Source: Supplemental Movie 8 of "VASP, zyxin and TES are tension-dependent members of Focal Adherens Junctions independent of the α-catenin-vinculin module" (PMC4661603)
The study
The authors use cultured endothelial and epithelial cells to ask how the actin regulators VASP, zyxin and TES relate to cell-cell junctions, including Focal Adherens Junctions (FAJs: punctate junctions under tension, attached to radially oriented actin bundles).

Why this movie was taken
It is part of testing which parts of zyxin matter for where it sits in the cell. Live DU145 cells (a human epithelial line) express dsRed-tagged zyxin, shown in grey; brightness reports the tagged protein only, with no separate junction or actin marker. Four panels show different cells: wild type (top left); 4A, mutated in the Ena/VASP-binding region (top right); DLim, LIM domains deleted (bottom left); 4A-DLim, both changes (bottom right). No drug treatment is stated. Widefield imaging, 180 frames; the printed clock runs 00:00 to 02:59, units not given, probably h:min (about 1 min per frame). Scale bar length not stated. Display contrast may differ between panels.

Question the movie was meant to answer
Where in the cell does each zyxin version localise over time, and does this differ between versions?

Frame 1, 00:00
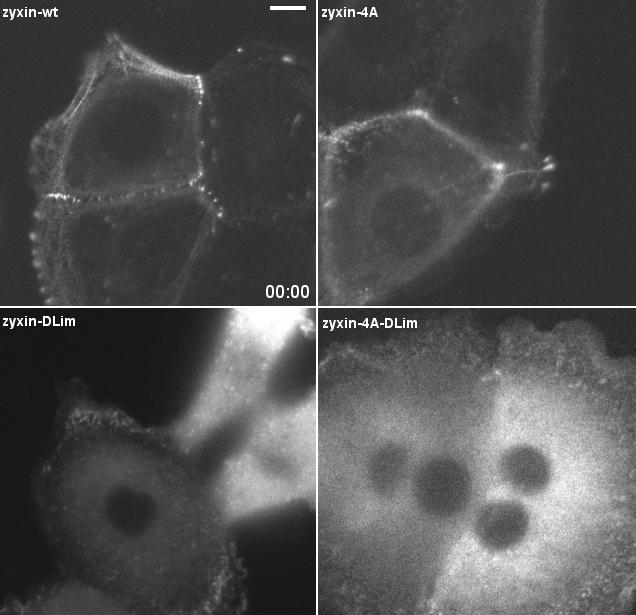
These epithelial cells pull on one another through cadherin junctions and on the substrate through focal adhesions, both anchored to contractile actin bundles. In other work, zyxin's C-terminal LIM domains are needed to reach focal adhesions and stress fibres and suffice for recruitment to strained fibres [PMC3749209], while its N-terminal proline-rich repeats bind Ena/VASP proteins, promoters of actin assembly and repair. The mutants ask which of these parts places zyxin at junctions.

At the start, wild-type zyxin already occupies puncta in rows along cell-cell borders, probably including FAJs and present even beside a weakly labelled neighbour, as well as bundles along the free edge and peripheral spots resembling focal adhesions. Zyxin-4A lies along the borders as a continuous band that runs on, weaker, around the free margin, brightens at corners where bundles converge, and joins adhesion-like spots at a protrusion tip. Ena/VASP binding is therefore not essential for reaching bundles and adhesions, but no row of discrete junctional puncta is visible here. DLim is mostly cytoplasmic, with short streaks at the cell margins, perhaps held there by Ena/VASP. 4A-DLim is the most diffuse, with only faint marginal texture and a small bright patch where two cells appear to meet. Nuclei exclude both LIM-less proteins, consistent with zyxin's known nuclear export. Cell thickness and expression level also shape widefield brightness, so location is more informative than intensity.

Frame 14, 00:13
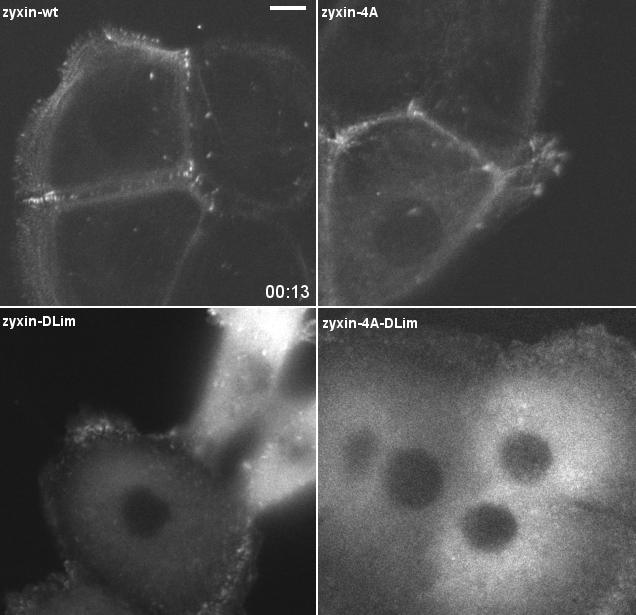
The wild-type cells spread outward at their free edge: the inward-curved margin bows out, and zyxin's coarse peripheral spots give way to many finer puncta, probably young adhesions under an advancing lamella, with arc-like bundles behind them. Along the border between the two strongly labelled cells, zyxin-positive bands thicken on either side of the beads, which persist between them, so the cells probably line this junction with parallel bundles while keeping discrete attachments. Short streaks remain at the border's ends, where edge bundles meet the junction and pull is probably greatest.

The zyxin-4A cells turn a narrow protrusion into a fan of adhesion-like spots joined by fibres to the nearby corner, while border signal persists. Zyxin-4A can therefore enter newly built adhesions as well as existing ones, although endogenous zyxin may help.

DLim stays in short streaks on shifting margins. 4A-DLim remains diffuse, and its contact patch has gone, making that patch more likely a transient membrane fold than junctional recruitment.

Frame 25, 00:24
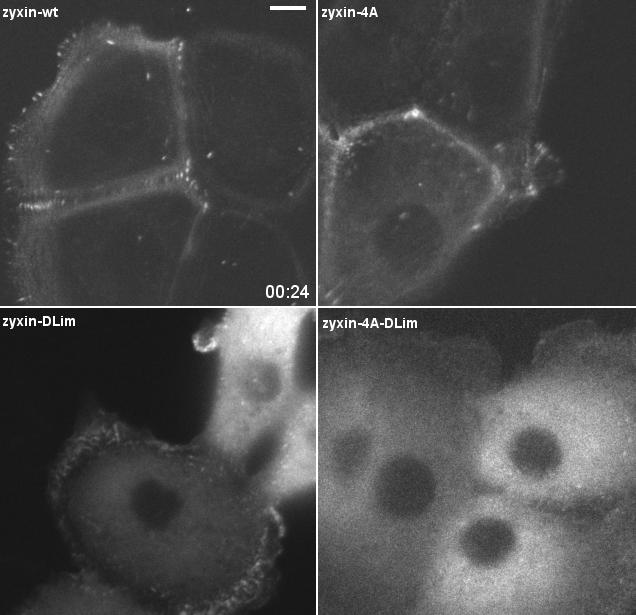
The wild-type cells keep spreading, and their peripheral adhesions appear to mature: zyxin's fine fringe resolves into fewer, discrete spots at the advancing edge, with bundles set back behind them. Along the border between the two strongly labelled cells, puncta still sit in a row between two parallel bands, which have grown clearer. The bands are probably actin bundles in each cell, with the puncta marking junctional attachments.

The zyxin-4A cells reorganise their protrusion from a fan into a rounded ruffle, and the nearby angular corner becomes a curve, suggesting a shift in pull. Zyxin-4A stays on the border and at the sharp vertex throughout.

DLim labels margins that repeatedly fold into loops, and it outlines a ruffle or bleb growing from the brighter cell. Ena/VASP could hold it there, though folded membrane also brightens widefield signal. The 4A-DLim cells draw partly apart, opening a notch at the free edge, yet the protein gathers neither there nor along the darkening contact between two cells.

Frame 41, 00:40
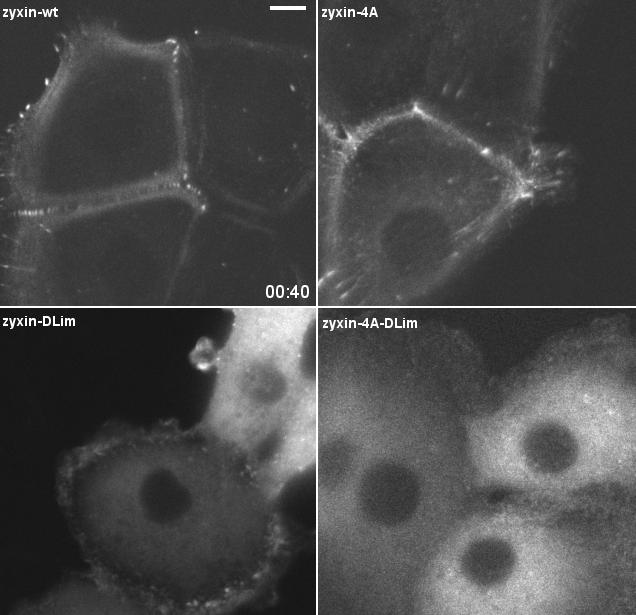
The zyxin-4A cells rebuild the tension-bearing corner they had relaxed. Adhesion-like spots lengthen in the protrusion, then the curved border is drawn outward into a sharp vertex, with straight bundles converging on it. Zyxin-4A marks the vertex, the border and new streaks in the neighbouring cell, so it still follows sites that are probably loaded.

The wild-type cells stop spreading along part of the free edge, which turns slightly inward as the fine fringe thins to fewer, brighter adhesions, suggesting pull now outweighs protrusion. Puncta align like ladder rungs between the two border bands and reach the free edge, supporting junctional attachments between paired bundles.

The brighter DLim cell repeatedly collapses and rebuilds its bleb or ruffle, which swells at about 00:24, 00:32 and 00:40, its rim brightening each time. DLim thus follows transient protrusions, partly perhaps through folded membrane. The 4A-DLim cells begin to part where three of them meet: a small dark gap appears there between about 00:36 and 00:40, while the free-edge notch keeps changing, yet the protein stays diffuse and does not line either opening.

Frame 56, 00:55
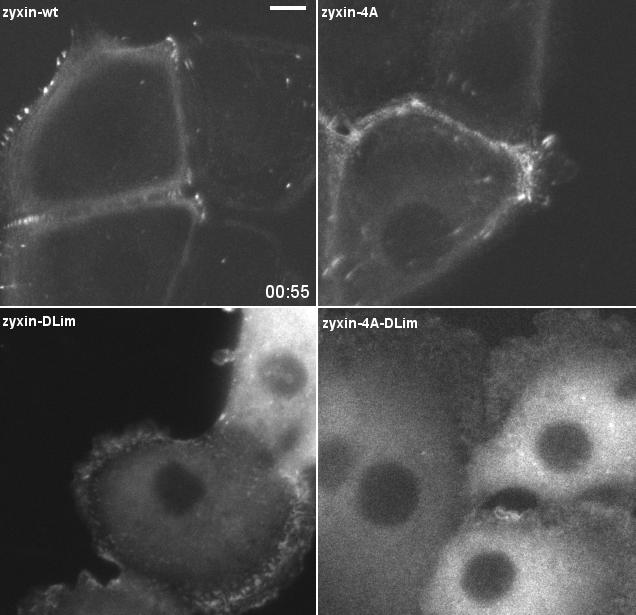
The 4A-DLim cells break one contact while making another. The gap where three cells meet widens steadily until about 00:53, while lamellae from two of them advance and close the free-edge notch. The lower cell then pushes a curled ruffle into the gap, cutting its open area by about two-thirds within two minutes. 4A-DLim lines neither the newly closed contact nor most of the gap's rim; it brightens only in that ruffle. Since this version should not bind Ena/VASP, folded membrane alone can probably produce such a signal, which weakens the case that Ena/VASP holds DLim in its bleb.

The two DLim cells shift together, opening a cleft behind against a third cell, while the larger cell's ruffled front fills the space beside its neighbour. DLim's streaks persist on ruffling margins, with no continuous line along the contact.

The zyxin-4A cells withdraw their protrusion: its spots condense inward and the vertex flattens into a short, bright edge, presumably contractile. Wild-type zyxin forms a more regular row of short adhesions at the free edge. From about 00:51 a small dark opening appears at the corner where the two strongly labelled wild-type cells meet dimmer neighbours, between zyxin-rich spots, so this multicellular junction is probably starting to part.

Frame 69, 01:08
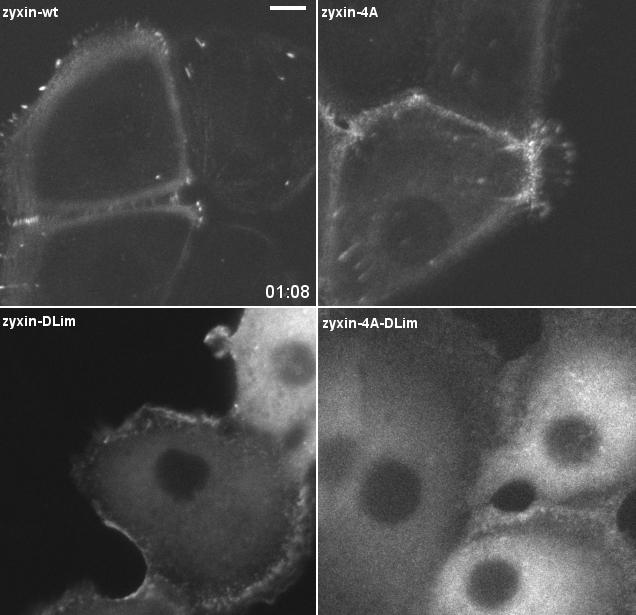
The wild-type cells open a gap at the corner where the border between the two strongly labelled cells meets dimmer neighbours. From about 00:55 the dark space there enlarges, and the paired bands separate beside it, leaving short zyxin-positive bridges between them and bright spots on its rim. This fits junctional attachments resisting pull as a multicellular corner comes apart, though no junction marker confirms it and a barely labelled neighbour could occupy part of the space. At the free edge, the upper wild-type cell resumes spreading where a taut bundle had held its margin inward: the margin bows into a lamella fringed with fine puncta, probably young adhesions, and the old bundle loses definition.

The zyxin-4A cells protrude again: a fresh fan of spots forms beyond the short bright edge, which persists at its base. Ena/VASP binding is thus dispensable for repeated entry into new adhesions.

As the cleft behind the DLim cell widens, DLim forms a thin line along its smooth, concave margin. Ruffling explains this poorly; Ena/VASP-rich actin could hold it there, but a thickened edge could too.

The 4A-DLim gap, narrowed by the ruffle to about 00:57, re-widens roughly threefold by 01:08, and a second gap opens between the two brighter cells from about 00:59. The free-edge notch reopens. Faint signal follows the lower cell's margin at the first gap, possibly from overlapping lamellae.

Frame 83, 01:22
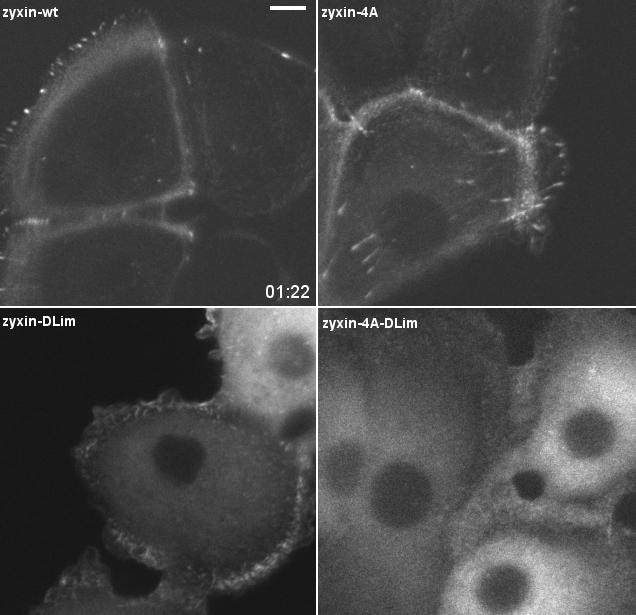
The DLim cell switches its rear margin from taut to protrusive. From 01:10 the smooth, concave edge breaks into ruffles and advances, while the third cell extends a protrusion alongside, so the cleft narrows to a pocket. The thin DLim line, present for about ten minutes while the edge was smooth, gives way to short ruffle streaks. It therefore belonged to the smooth, probably contractile edge, although a thickened margin could still account for it. On the other side of this cell, a gap becomes distinct beside the brighter cells.

The zyxin-4A cells load their new adhesions. Spots lengthen into streaks roughly perpendicular to the short contractile edge, on both sides of it, and those deeper in the cell sharpen too. Zyxin-4A therefore stays in adhesions as they apparently mature, again without needing Ena/VASP binding.

The wild-type cells draw apart further at the multicellular corner: the gap deepens along their shared border, and a zyxin-positive bridge spans its inner end, probably a junctional attachment under pull. At the free edge, adhesions form a regular row ahead of the broad arc.

The 4A-DLim cells shrink their first gap by about 60% by 01:17 as lamellae spread, then let it partly reopen by 01:22, while the second gap persists. The margin signal disperses, favouring transient folding or overlap over recruitment.

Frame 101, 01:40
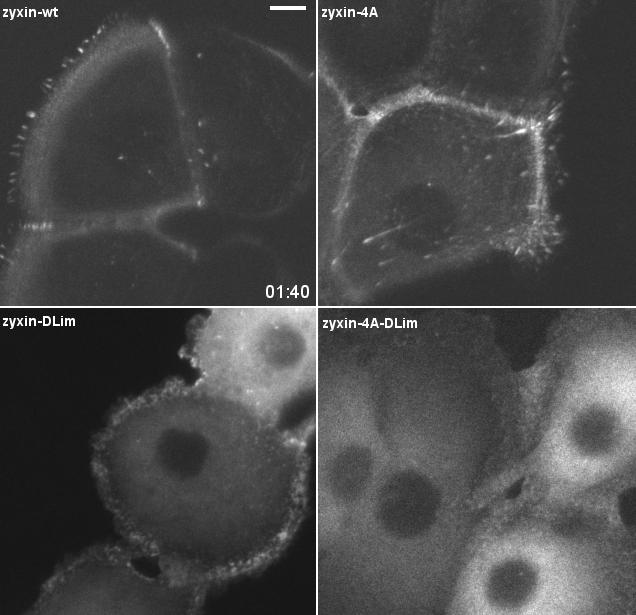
The wild-type cells let their shared border part further. The multicellular gap advances along it, and bridges across its inner end are taken into the rim one after another between about 01:24 and 01:36, leaving a smooth, zyxin-lined apex. The bridges may have detached or merged into that rim, so lasting tension on any one is uncertain. Streaks remain where the border meets the free edge, and free-edge spots become short radial streaks, probably loaded adhesions.

The zyxin-4A cells redistribute their pull into two strengthened corners. The short edge between them straightens and moves outward as a rosette of radial spots builds around the lower corner, while long streaks sharpen at the upper one and deeper in the cell. The small gap at a multicellular corner, already open for an hour, persists; zyxin-4A lies on its flanks and the adjoining borders, but its band continues around the free edge, so this need not be specific to junctions.

The larger DLim cell draws in its outer flank and rounds, while the pocket against the third cell shrinks further. DLim follows the ruffled rim but forms no line along the contact with the brighter cell. The 4A-DLim cells reduce their gap to a slit, mostly from 01:31 to 01:34; a faint straight strip beside it is probably overlap or folding.

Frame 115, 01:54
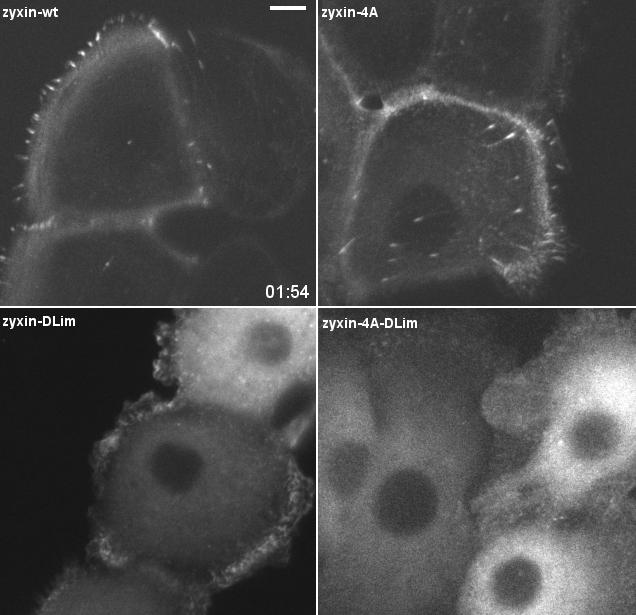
Both LIM-less lines seal gaps between cells, so the movie shows whether these proteins gather where margins newly meet. The first 4A-DLim gap closes by about 01:43 and the second by about 01:53, and the DLim pocket against the third cell closes by about 01:52, yet neither protein draws a line along the new contact; overlapping lamellae need not be mature junctions. DLim instead stays on ruffles, which now break into separate patches around the larger cell, while the gap beside the brighter DLim cells enlarges. From about 01:47 a 4A-DLim cell swells a rounded lobe toward its neighbour; its signal is even, with no bright rim, probably cytoplasm in a lamella or bleb lying over that cell.

The zyxin-4A cells relax the upper corner: it rounds into a curve, while its streaks and the deeper ones shorten into separate spots. Pull probably shifts toward the lower corner, whose fan folds into a loop. Zyxin-4A thus follows adhesion shrinkage as well as growth.

Wild-type edge adhesions brighten and lengthen while the arc behind them becomes more fibrous, and new streaks appear in the neighbouring cell, consistent with continued loading. The gap at their multicellular corner stays open, with zyxin brightest at its inner apex.

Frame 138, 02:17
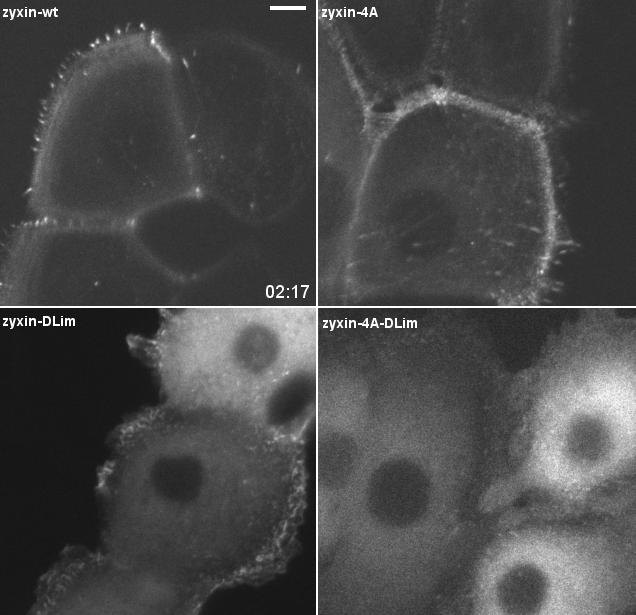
The wild-type cells part further at their multicellular corner: the gap roughly doubles in area, and its inner apex moves along the shared border toward the free edge. Beads persist in a row on the shortening contact and stand out more clearly, and zyxin marks the apex and the gap's other corners, all probably under pull. Edge adhesions shorten and the arc narrows, suggesting the earlier loading there has eased.

The zyxin-4A cell redistributes its pull again. Deep adhesion streaks lengthen until about 02:09, then shorten and fade as the lower fan shrinks. Meanwhile the upper corner becomes angular again, so the shift of load to the lower corner at 01:54 was brief. The older multicellular gap narrows to a slit, while a second small hole opens at the vertex on the neighbouring border from about 02:00, beside bright zyxin-4A.

DLim keeps following protrusions: the brighter cell's loops form and collapse within minutes, and the lower cell begins ruffling. The gap beside the brighter cells is now large, and a patch flares on the tongue of cell bordering it around 02:06–02:10, then fades to short streaks, more like ruffling than stable junctional recruitment.

The 4A-DLim lobe is gone by 02:02, and a neighbouring lamella narrows into a finger. By 02:17 a small dark spot reappears where the gap had sealed; the protein stays diffuse.

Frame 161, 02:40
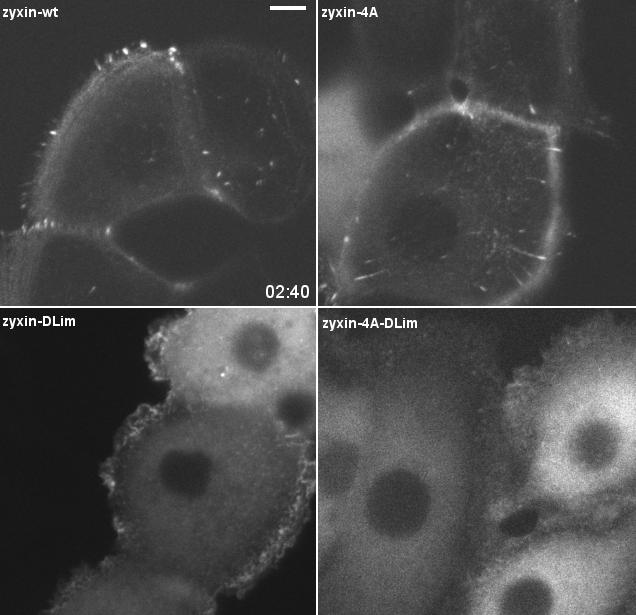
The zyxin-4A cell gives up its lower fan and smooths its margin into a continuous band, while short adhesions just inside lengthen from about 02:28 into streaks meeting that band at right angles. This suggests edge contraction loading radial bundles and their adhesions, without zyxin binding Ena/VASP. The hole at the upper vertex enlarges; zyxin-4A stays concentrated beside it and briefly forms inward spikes, fitting a junction under pull. The left neighbour brightens, probably thickening or rounding, as its border line fades and the slit-like gap widens.

The wild-type cells lose more of their shared contact to the widening multicellular gap, leaving it about a third shorter than an hour earlier, yet beads persist on what remains and zyxin stays bright at the gap's apex. Free-edge adhesions become fewer but brighter near the cell's outermost point, arcs turn fibrous, and the right neighbour gains discrete adhesions.

The 4A-DLim cells lose the contact that had sealed: their gap widens again, mainly after 02:28, without a signal outlining it, while faint texture follows a ruffle at the notch. DLim stays on ruffles; as the gap beside the brighter cells shrinks, its inner rim flares around 02:19–02:26, then fades.

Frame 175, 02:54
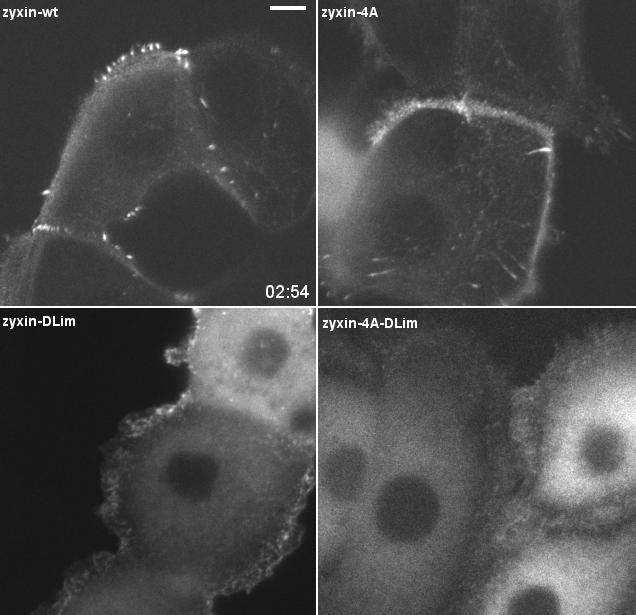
The zyxin-4A cells repair a junctional gap while still pulling on its vertex: the hole, open since about 02:00, closes by about 02:47, yet zyxin-4A stays concentrated there in a star of short spikes. The upper border then thickens into a fringed band, and a long streak sharpens at the adjacent corner as the free edge straightens, probably loading that adhesion. The bright neighbour blurs the left border as it probably rounds or overlaps it.

The left wild-type cell narrows between its outer flank, which straightens, and its inner margin, which retracts around the still widening gap. New zyxin spots appear along the retracting margins of both cells beside the gap from about 02:43, probably adhesions or junctional remnants resisting withdrawal; free-edge spots and border beads persist.

The 4A-DLim gap stays open until about 02:50, then closes quickly as lamellae cover it, again without a contact line. The brighter DLim cell's loops collapse into short spikes by 02:52 before one re-forms; DLim still follows ruffles, and the rim of the gap beside the brighter cells flares again from about 02:43 to 02:47 before dimming.

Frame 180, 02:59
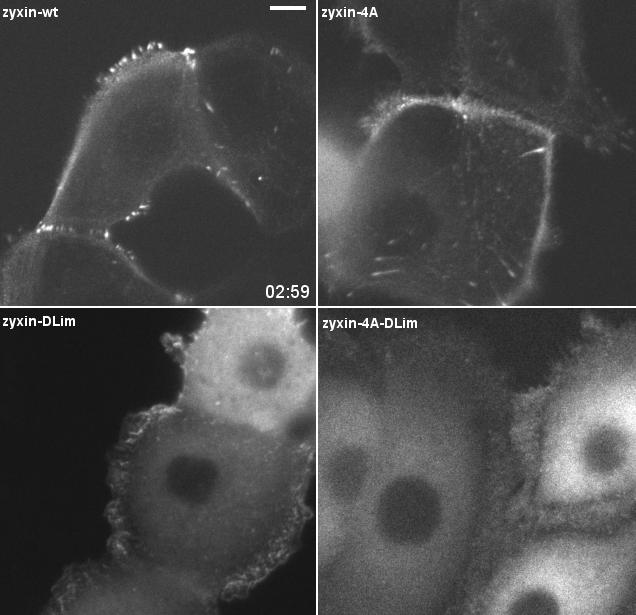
The left wild-type cell is probably still contracting between anchored sites: zyxin brightens along its straightened outer flank, while an isolated flank spot fades by 02:59. The recently formed spots on its gap-facing margin multiply into a row of short streaks. Their persistence favours adhesions that resist withdrawal, though junctional remnants remain possible. Border beads and free-edge adhesions persist, and the gap stays wide open.

The zyxin-4A cell keeps its corner streak and deep adhesions, but its vertex spikes soften into puncta by 02:59, suggesting local pull eases. The DLim loop swells at 02:55, collapses within a minute and re-forms smaller. The resealed 4A-DLim contact stays unmarked.

Across these few cells, the LIM region appears necessary for stable placement at junctions, bundles and adhesions. Ena/VASP binding is dispensable for adhesions and edge bundles; whether zyxin-4A reaches junctions is unresolved, because its border band continues around the free edge and lacks the bead rows of wild type. DLim's stronger signal on ruffles may reflect Ena/VASP binding, but folding and expression differences remain confounders.

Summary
These epithelial cells pull on neighbours and substrate through actin-anchored junctions and adhesions. In other work, zyxin's LIM domains are needed to reach adhesions and stress fibres [PMC3749209].

Wild-type cells spread from 00:13, keeping zyxin in border puncta and free-edge adhesions, with puncta between paired border bands, probably actin. From about 00:51 a gap opened where these cells met dimmer neighbours. Zyxin-positive bridges spanned its inner end (01:08–01:22), then joined its rim. The gap widened through most of the remaining movie, shortening the shared contact, while beads persisted on the remainder and spots lined the retracting margins from about 02:43.

The zyxin-4A cells repeatedly extended and withdrew a protrusion (about 00:13–01:22), then smoothed that margin into a continuous band by 02:40. Zyxin-4A tracked the peripheral band, vertices and lengthening or shrinking adhesion streaks. A hole at one vertex opened from about 02:00 and closed by 02:47.

DLim stayed mostly cytoplasmic, with streaks on ruffling margins; its rear cleft closed by about 01:52, while another gap beside the brighter cells enlarged, then shrank after about 02:20. The 4A-DLim cells opened a gap from about 00:38, sealed it by about 01:43, then reopened and resealed it between about 02:17 and 02:55. The protein stayed diffuse, apart from brief ruffle or overlap signals.

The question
The versions differ in location. Wild-type zyxin occupies junctional puncta, edge bundles and adhesion-like streaks throughout (00:00, 00:40, 02:59). Zyxin-4A occupies edge bundles and adhesion streaks (00:40, 01:22, 02:59), so Ena/VASP binding appears dispensable there. Along cell-cell borders it forms a band that continues around the free edge, with no wild-type-like rows of puncta, so the movie does not establish that it reaches FAJs. DLim is largely cytoplasmic with ruffle-edge streaks and no stable contact line (01:22, 02:17), and 4A-DLim is nearly diffuse (00:00, 02:59). The LIM region therefore seems necessary for junction and adhesion targeting.

The authors' legend states that none of the mutants localises to cell-cell junctions. The movie agrees for both LIM-less forms; for zyxin-4A it fits loss of discrete puncta, but bright signal clearly remains along borders and at vertices. It answers the question only partly: there are few cells per version, no junction or actin marker to identify FAJs, unequal expression, and probably endogenous zyxin.

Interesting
1. DLim marks ruffles and loops more strongly than 4A-DLim, perhaps because Ena/VASP at protruding edges holds it there. A thin DLim line also lay on a smooth concave edge for about ten minutes (00:59–01:09), which ruffling explains poorly. Confidence is low to moderate, because folded or thickened membrane also brightens and the cells behave differently. Ratio imaging against a cytosolic or membrane marker, with Ena/VASP depletion, would test this.

2. Wild-type beads often sit like ladder rungs between paired bands, whereas the zyxin-4A border looks more continuous. Ena/VASP binding might help gather zyxin into discrete tension-bearing attachments. Confidence is low: cell state, weakly labelled neighbours, contact geometry and focus could explain it. Confocal imaging with E-cadherin, vinculin and actin in many zyxin-depleted, rescued cells would test it.

3. A wild-type multicellular corner comes apart while zyxin stays on bridges, on the gap's apex and, from about 02:43, in spots on the retracting margins. The spots could be new substrate adhesions resisting withdrawal or remnants of junctions. The opening is clear, but its cause and the spots' identity are not; a barely labelled neighbour could fill part of the dark space. TIRF imaging with paxillin and E-cadherin would separate these options, and laser-cutting nearby bundles would show whether their zyxin depends on tension.

